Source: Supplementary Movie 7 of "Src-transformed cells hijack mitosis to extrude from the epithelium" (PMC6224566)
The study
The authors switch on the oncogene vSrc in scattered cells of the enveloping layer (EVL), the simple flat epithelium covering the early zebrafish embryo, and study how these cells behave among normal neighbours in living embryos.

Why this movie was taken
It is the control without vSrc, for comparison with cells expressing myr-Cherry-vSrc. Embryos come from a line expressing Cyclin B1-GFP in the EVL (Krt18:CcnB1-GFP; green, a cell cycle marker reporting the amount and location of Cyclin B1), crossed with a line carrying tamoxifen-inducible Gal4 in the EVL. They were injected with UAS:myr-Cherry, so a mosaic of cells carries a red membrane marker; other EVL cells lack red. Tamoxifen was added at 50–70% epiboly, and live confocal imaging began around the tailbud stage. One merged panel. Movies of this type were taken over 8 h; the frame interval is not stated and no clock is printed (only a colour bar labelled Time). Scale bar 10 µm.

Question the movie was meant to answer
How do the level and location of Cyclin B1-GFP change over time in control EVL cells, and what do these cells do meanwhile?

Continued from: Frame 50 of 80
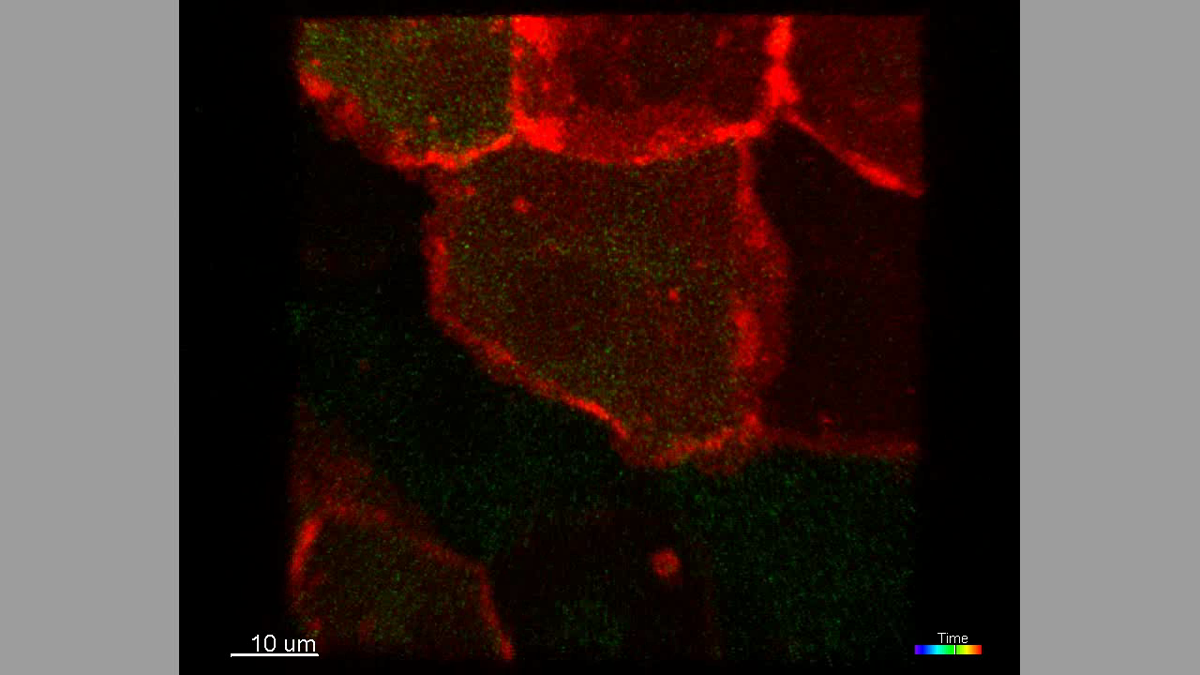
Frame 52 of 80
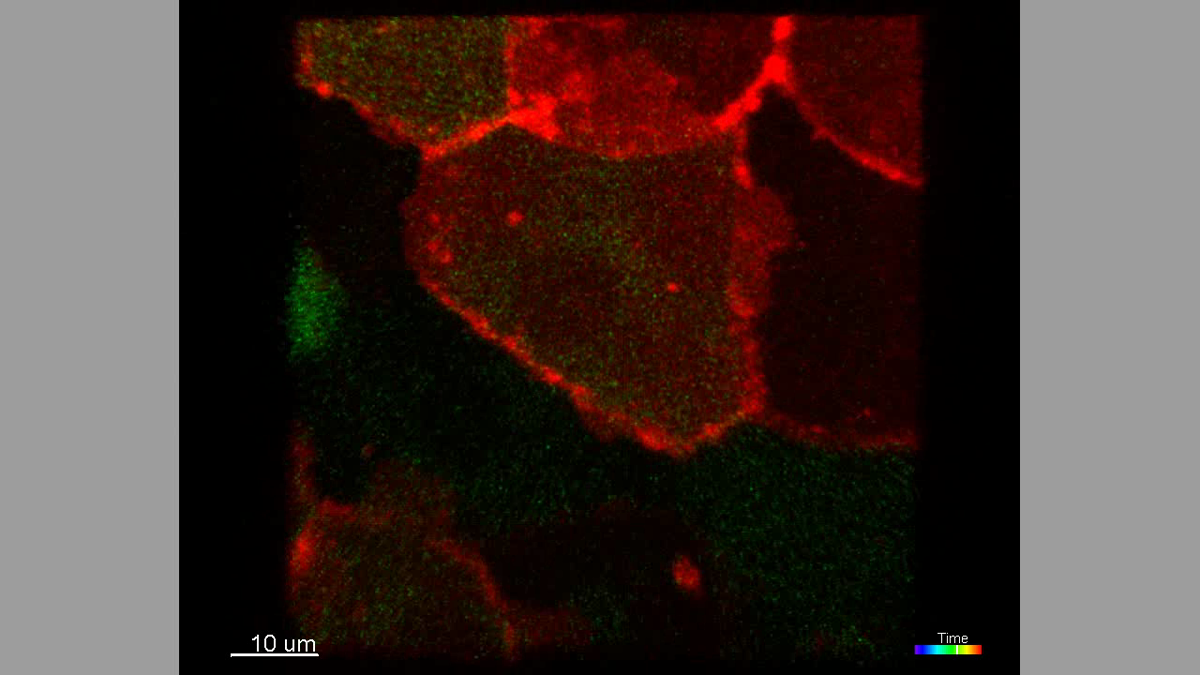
The unlabelled cell at the left edge still holds Cyclin B1-GFP rather than having destroyed it. A compact bright patch appears at frame 51 and by frame 52 reaches about 6 by 12 µm, where the left cell's signal faded at frames 45–49. Synthesis is unlikely to rebuild so much within two frames, so the earlier loss was more likely withdrawal from view, if this is the same cell. The patch only matches the brightness of that cell's earlier cytoplasm, whereas reporter in the upper cell roughly doubled on nuclear import, so cytoplasm returning to view fits better than import here. Its edge, earlier pointed, comes back convex, so the cell may be rounding or dividing beyond the field. The central cell does not shift with it, so whole-sheet drift is unlikely.

The central Cherry cell still excludes its faint Cyclin B1 from a dark nuclear area, consistent with S/G2, and stays flat. Its left corner sends out a short spike at frame 51, which is gone by frame 52 as that margin bulges about 3 µm outward. Its sheet under the upper daughter regrows to about 10 µm and its right flap narrows below, while the lower-left Cherry cell extends new flaps.

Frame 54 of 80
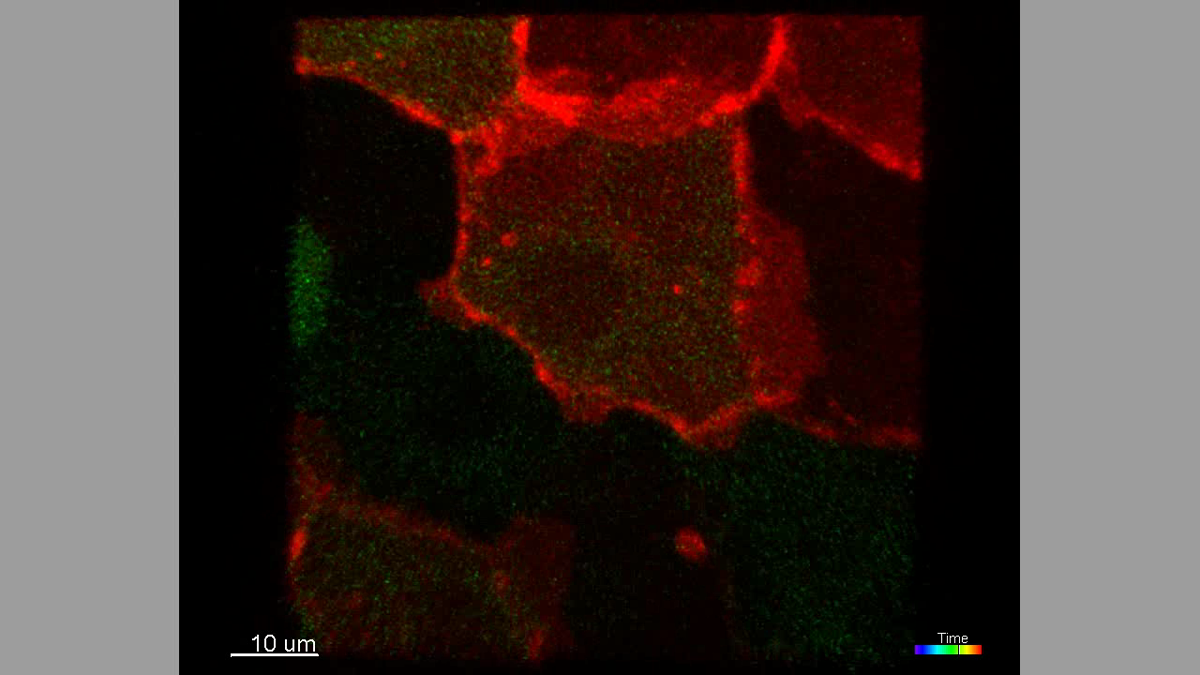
The central Cherry cell is probably contracting on its left side while staying in S/G2. Its left margin retreats about 6 µm over both intervals and straightens, while its lower-left border becomes concave between corners. Cortical actomyosin tension in this cell, or spreading of the dark left neighbour into the space, could explain it. Mitotic rounding is unlikely, because Cyclin B1-GFP still surrounds a clear dark nucleus and shows no nuclear import.

The cell protrudes even as its outline shrinks. Its flap onto the right cell broadens mainly by frame 54, reaching about 9 µm, and small flaps project past the retracting lower-left border. Its sheet under the upper daughter shortens to about half its frame-52 reach. The lower-left Cherry cell also spreads a wider flap, so neither behaviour needs vSrc.

The left-edge Cyclin B1-GFP patch persists, slightly narrower. In the upper cell, concentrated reporter dispersed within about two frames, so this persistence does not yet support mitotic entry; a reporter-rich cell shifting at the field edge remains plausible.

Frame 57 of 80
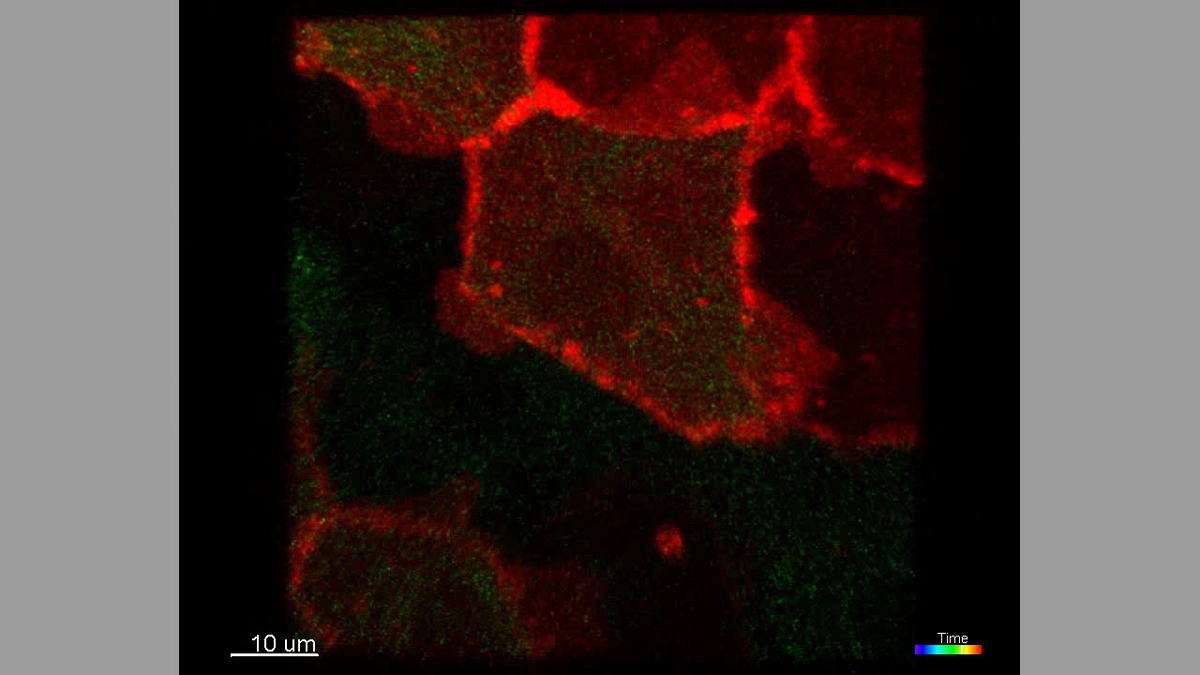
The unlabelled cell at the left edge is probably losing Cyclin B1 as it leaves mitosis. Its patch widens along the field edge at frames 55–56 while dimming, and by frame 57 is a diffuse haze at roughly half its frame-53 brightness. Because the patch was never brighter than the cell's earlier cytoplasm, envelope breakdown is not what this shows. Re-spreading while APC/C destroys the reporter, as the right and lower cells appeared to do, fits better. The cell is cropped, so withdrawal from view remains possible.

The central Cherry cell is still in interphase, with faint Cyclin B1 around a dark nucleus. Its lower-left border, concave before, bulges at frame 55 and then straightens, so that contraction was local and reversible rather than the start of rounding. Its right flap withdraws to the lower corner while a new one spreads from the left corner, and its sheet under the upper daughter regrows into a triangular lobe about 9 µm long.

The upper-left Cherry cell sends a flap about 5 µm onto its dark neighbour. The lower-left Cherry cell's outline rounds, but its reporter remains cytoplasmic and its flaps stay out, so cortical contraction fits better than mitosis.

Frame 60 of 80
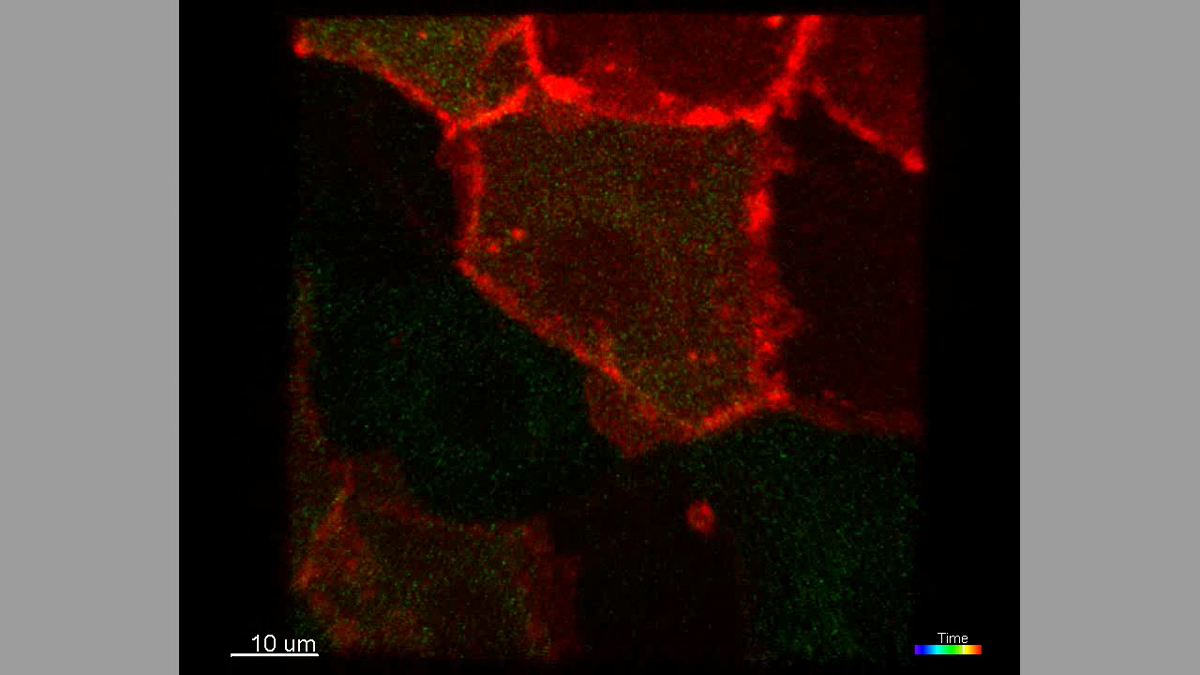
The unlabelled cell at the left edge has now lost its concentrated Cyclin B1. The haze left after the patch dispersed fades at frame 58 and is nearly gone by frame 60, as expected if APC/C destroys the reporter at mitotic exit. No furrow is visible, and withdrawal from view remains possible.

The central Cherry cell stays in interphase, still excluding faint Cyclin B1 from its dark nucleus. The unlabelled neighbour on its lower left shows a similar faint pattern, perhaps also S/G2.

The central cell relocates its protrusions rather than committing to a direction. Its left flap shrinks to a spike by frame 59 and disappears, its lower-right flap collapses into small ruffles, and a new flap reaches about 7 µm past the lower-left border within the last interval. Local switching of Rac-driven actin assembly could produce this.

The lower-left Cherry cell loses its rounded outline by frames 59–60, supporting reversible contraction. The upper-left cell withdraws its flap and straightens its margin.

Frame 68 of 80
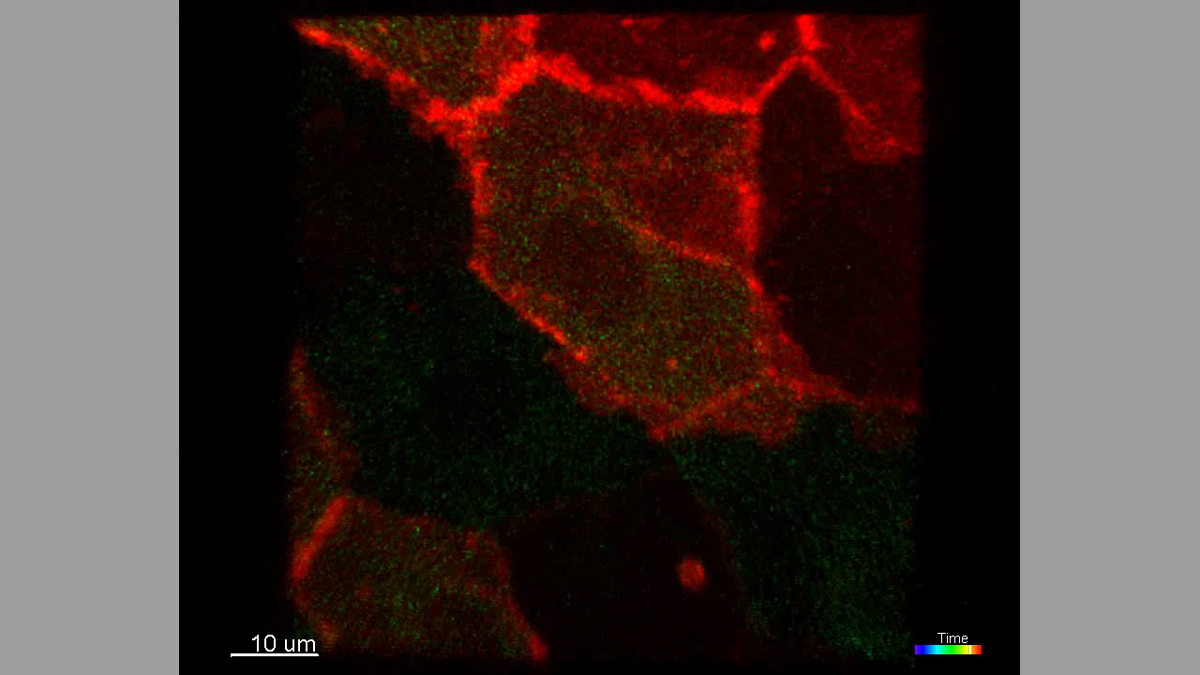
The central Cherry cell stays in interphase, probably S/G2, while a sheet-like domain overlaps or thins its upper-right part. By frame 67 this region has little Cyclin B1-GFP, and at frame 68 a sharp Cherry edge runs from near the nucleus to the right margin. This is unlikely to be a furrow: Cyclin B1 still surrounds one intact dark nucleus, with no preceding import or loss. The Cyclin-poor upper daughter may be sliding a lamellipodium roughly 15 µm beneath or over it, or the central cell may have folded or thinned there. Depth information would be needed to tell.

The nucleus stands out more sharply from frame 63, but the cytoplasmic Cyclin B1 around it has been level since about frame 61, so a change of focus or of nuclear shape explains this better than further accumulation. Production and turnover may now be in balance. The cell's flaps keep moving: right and left fringes broaden through frames 63–65 and then recede, while a lower-right flap spreads by frame 68.

The lower-left Cherry cell withdraws its flap from its dark neighbour, leaving a straight border. The right cell now wedges further between the upper daughters, suggesting continued junction remodelling after division.

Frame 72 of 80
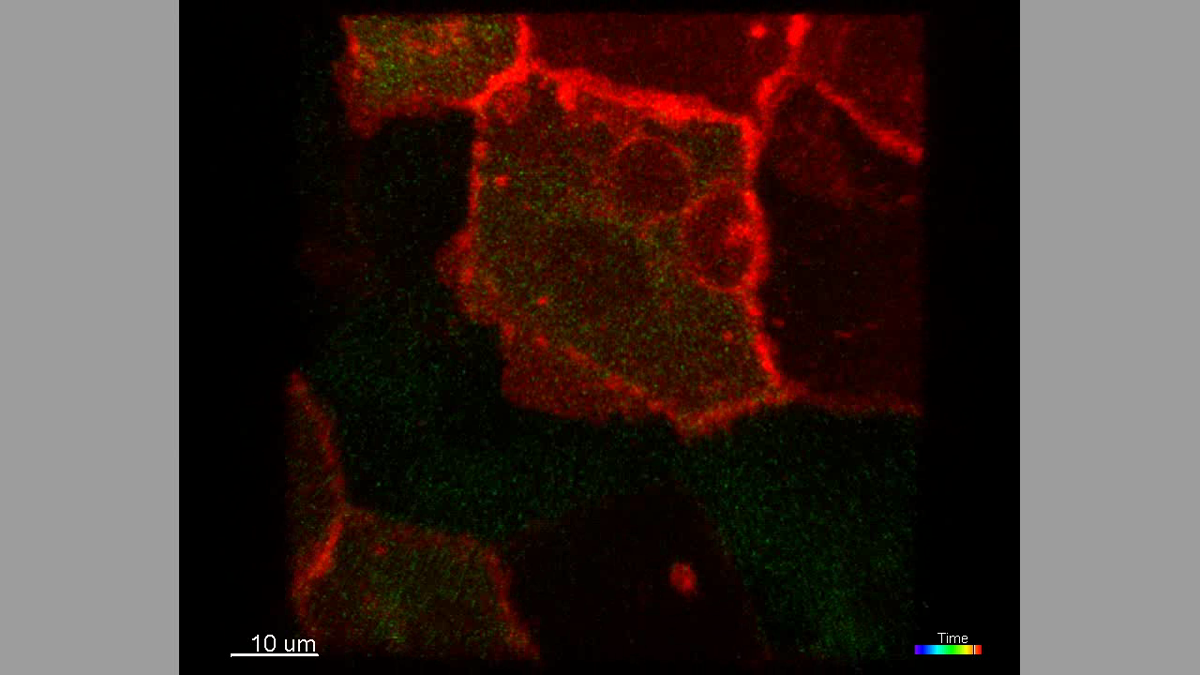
The overlap domain in the central Cherry cell has become round, so my frame-68 idea of a lamellipodium from the upper daughter, or a simple fold, now looks less likely. It rounds up from frame 69, forms a Cherry-rimmed, Cyclin B1-poor disc about 13 µm wide by frame 71, and by frame 72 two smaller discs flank its former position. An unlabelled deep cell rounding, then dividing while pressed into the EVL cell's membrane would give this sequence, but this is a guess. A large vacuole or macropinosome that split is the main alternative; depth views would help.

The central cell itself remains in interphase, with faint Cyclin B1 still around its own dark nucleus. Its lower-right flap narrows to a spike and disappears, while a new flap spreads about 7 µm past the lower-left border at frame 72.

The upper-left Cherry cell abruptly loses its tapered tip between frames 71 and 72, becoming blockier, with peak Cyclin B1-GFP up by about half and Cherry clusters in its middle. The right and lower GFP-rich cells made similar one-interval retractions during probable mitosis, so rounding or a furrow beyond the field edge is a serious possibility. Contraction thickening the cell could also explain the brightening.

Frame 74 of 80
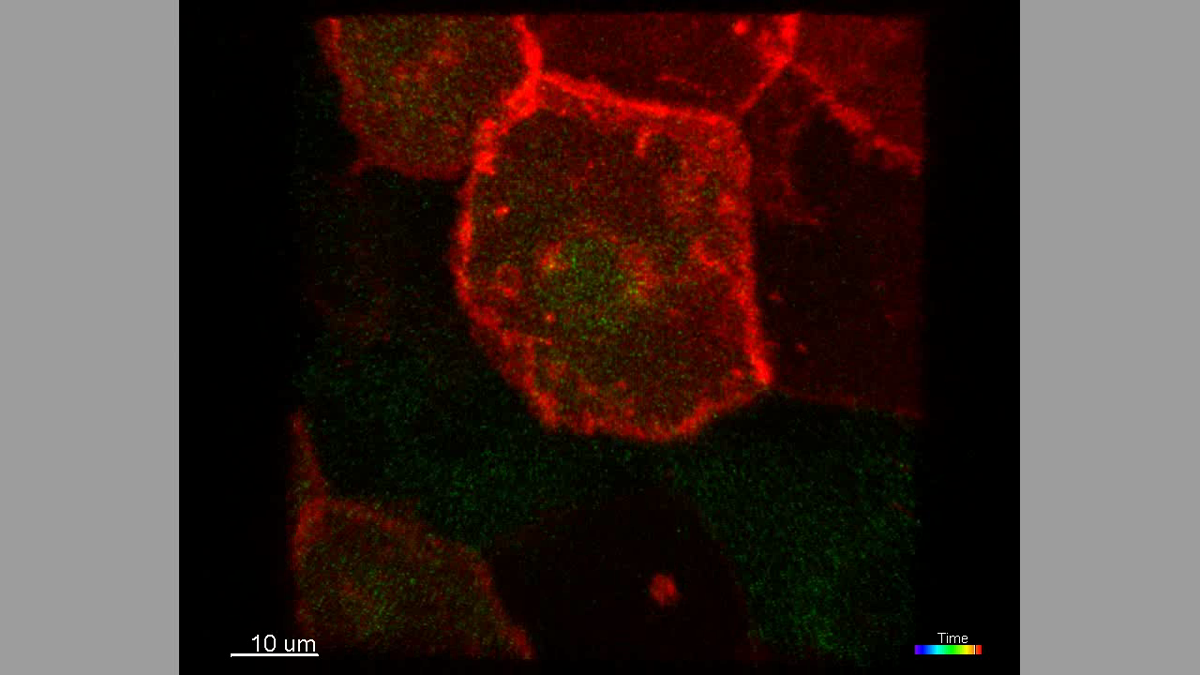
The central Cherry cell is now entering mitosis. Its nuclear area, which had excluded Cyclin B1-GFP since about frame 41, loses contrast by frame 73, and by frame 74 it holds the cell's strongest reporter in a patch about 12 µm wide. This fits rapid nuclear import of Cyclin B1–Cdk1 and confirms the earlier S/G2 reading. Cherry clusters, partly overlapping GFP, now flank the nucleus on opposite sides; they are probably endocytic vesicles gathered around separated centrosomes.

The cell's outline becomes convex at the same time, its left and lower-left borders bulging outward. The lower-left flap breaks into lobes at frame 73 and has gone by frame 74, suggesting that rising cortical tension is replacing protrusion.

One Cherry-rimmed disc loses its rim by frame 73 and the other has gone by frame 74, leaving a small ring. Vacuoles may have collapsed, or deep cells may have lost contact as this cell rounded.

The upper-left Cherry cell re-spreads about 6 µm while its peak Cyclin B1-GFP drops by almost half from frame 72. Thinning could account for part of this, but destruction at mitotic exit would give both changes, as in the right and lower cells.

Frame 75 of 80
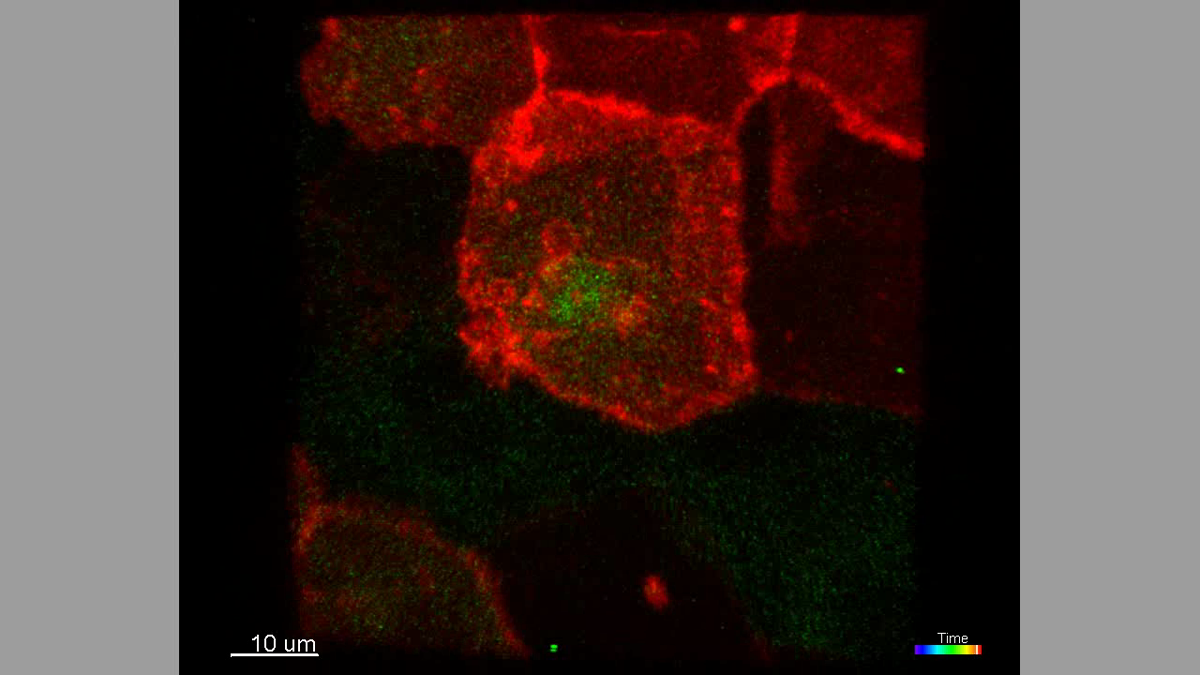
The central Cherry cell goes further into mitotic entry: Cyclin B1-GFP in its nuclear region brightens and tightens from about 12 µm to an irregular patch about 8 µm wide, leaving the surrounding cytoplasm dimmer by comparison. Continued import with Cdk1 explains the brightening. The smaller, uneven shape resembles the upper cell's patch at frame 33, so the envelope may be starting to break down, with reporter gathering on a forming spindle. Cherry clusters still flank the patch, as expected if vesicles mark the two centrosomes.

The cell has not rounded. Its lower-left border straightens, its bottom corner sharpens, and a ruffled flap about 5 µm long reappears at the left corner, so my frame-74 suggestion that tension was replacing protrusion was premature. In the upper cell, shape change also followed the Cyclin B1 shift.

The upper-left Cherry cell spreads another 4 µm or so away from the central cell, its diffuse reporter still well below the frame-72 level, which keeps mitotic exit the likelier reading of its earlier compaction.

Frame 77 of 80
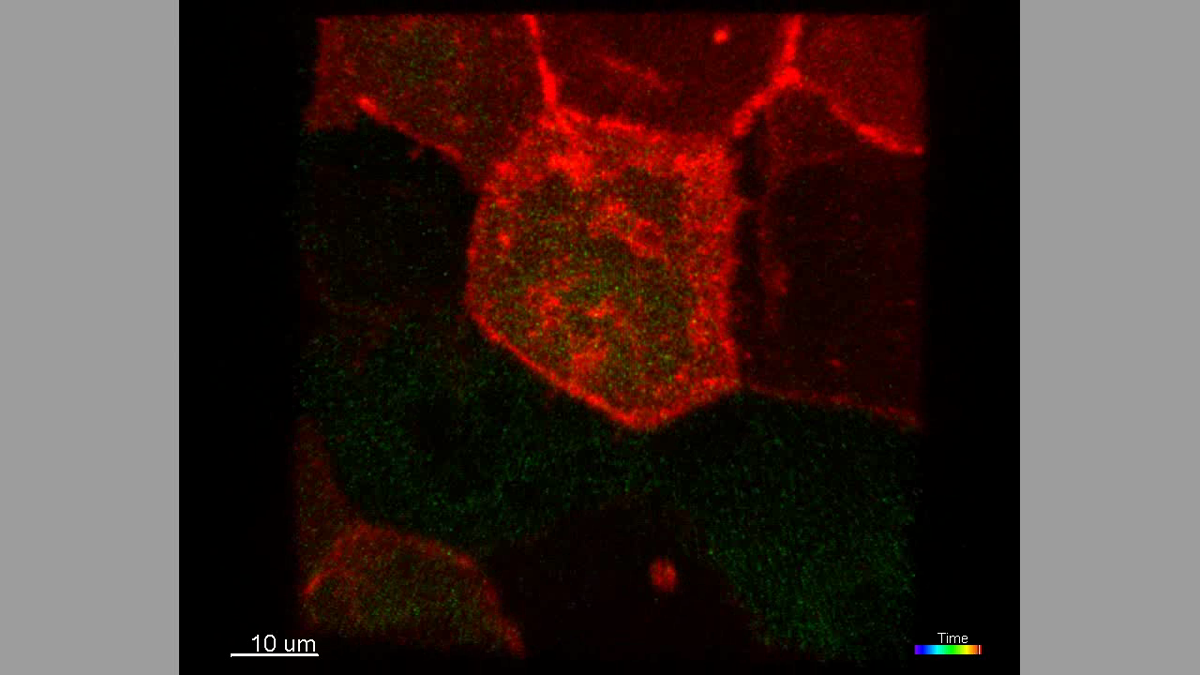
The central Cherry cell has probably passed nuclear envelope breakdown. Its concentrated Cyclin B1-GFP weakens at frame 76 to an irregular band between the flanking Cherry clusters, and by frame 77 is spread thinly through the cell. The average over the cell body hardly changes from frame 75 to 77, so released nuclear reporter is mixing with the cytoplasm and destruction by APC/C has not visibly begun. No spindle can be resolved, and the Cherry clusters become scattered, so they no longer mark two clear poles.

The cell also starts to compact. Its left flap is gone by frame 76, its lower-left border becomes smooth and taut by frame 77, and its upper and right margins draw in about 2–3 µm while the contacts appear to hold. Rising cortical tension probably drives this, and thickening would help explain the stronger Cherry across the cell. This is modest rounding, with no furrow yet; the sequence matches the upper cell's, so the ordering of reporter dispersal before shape change is repeated.

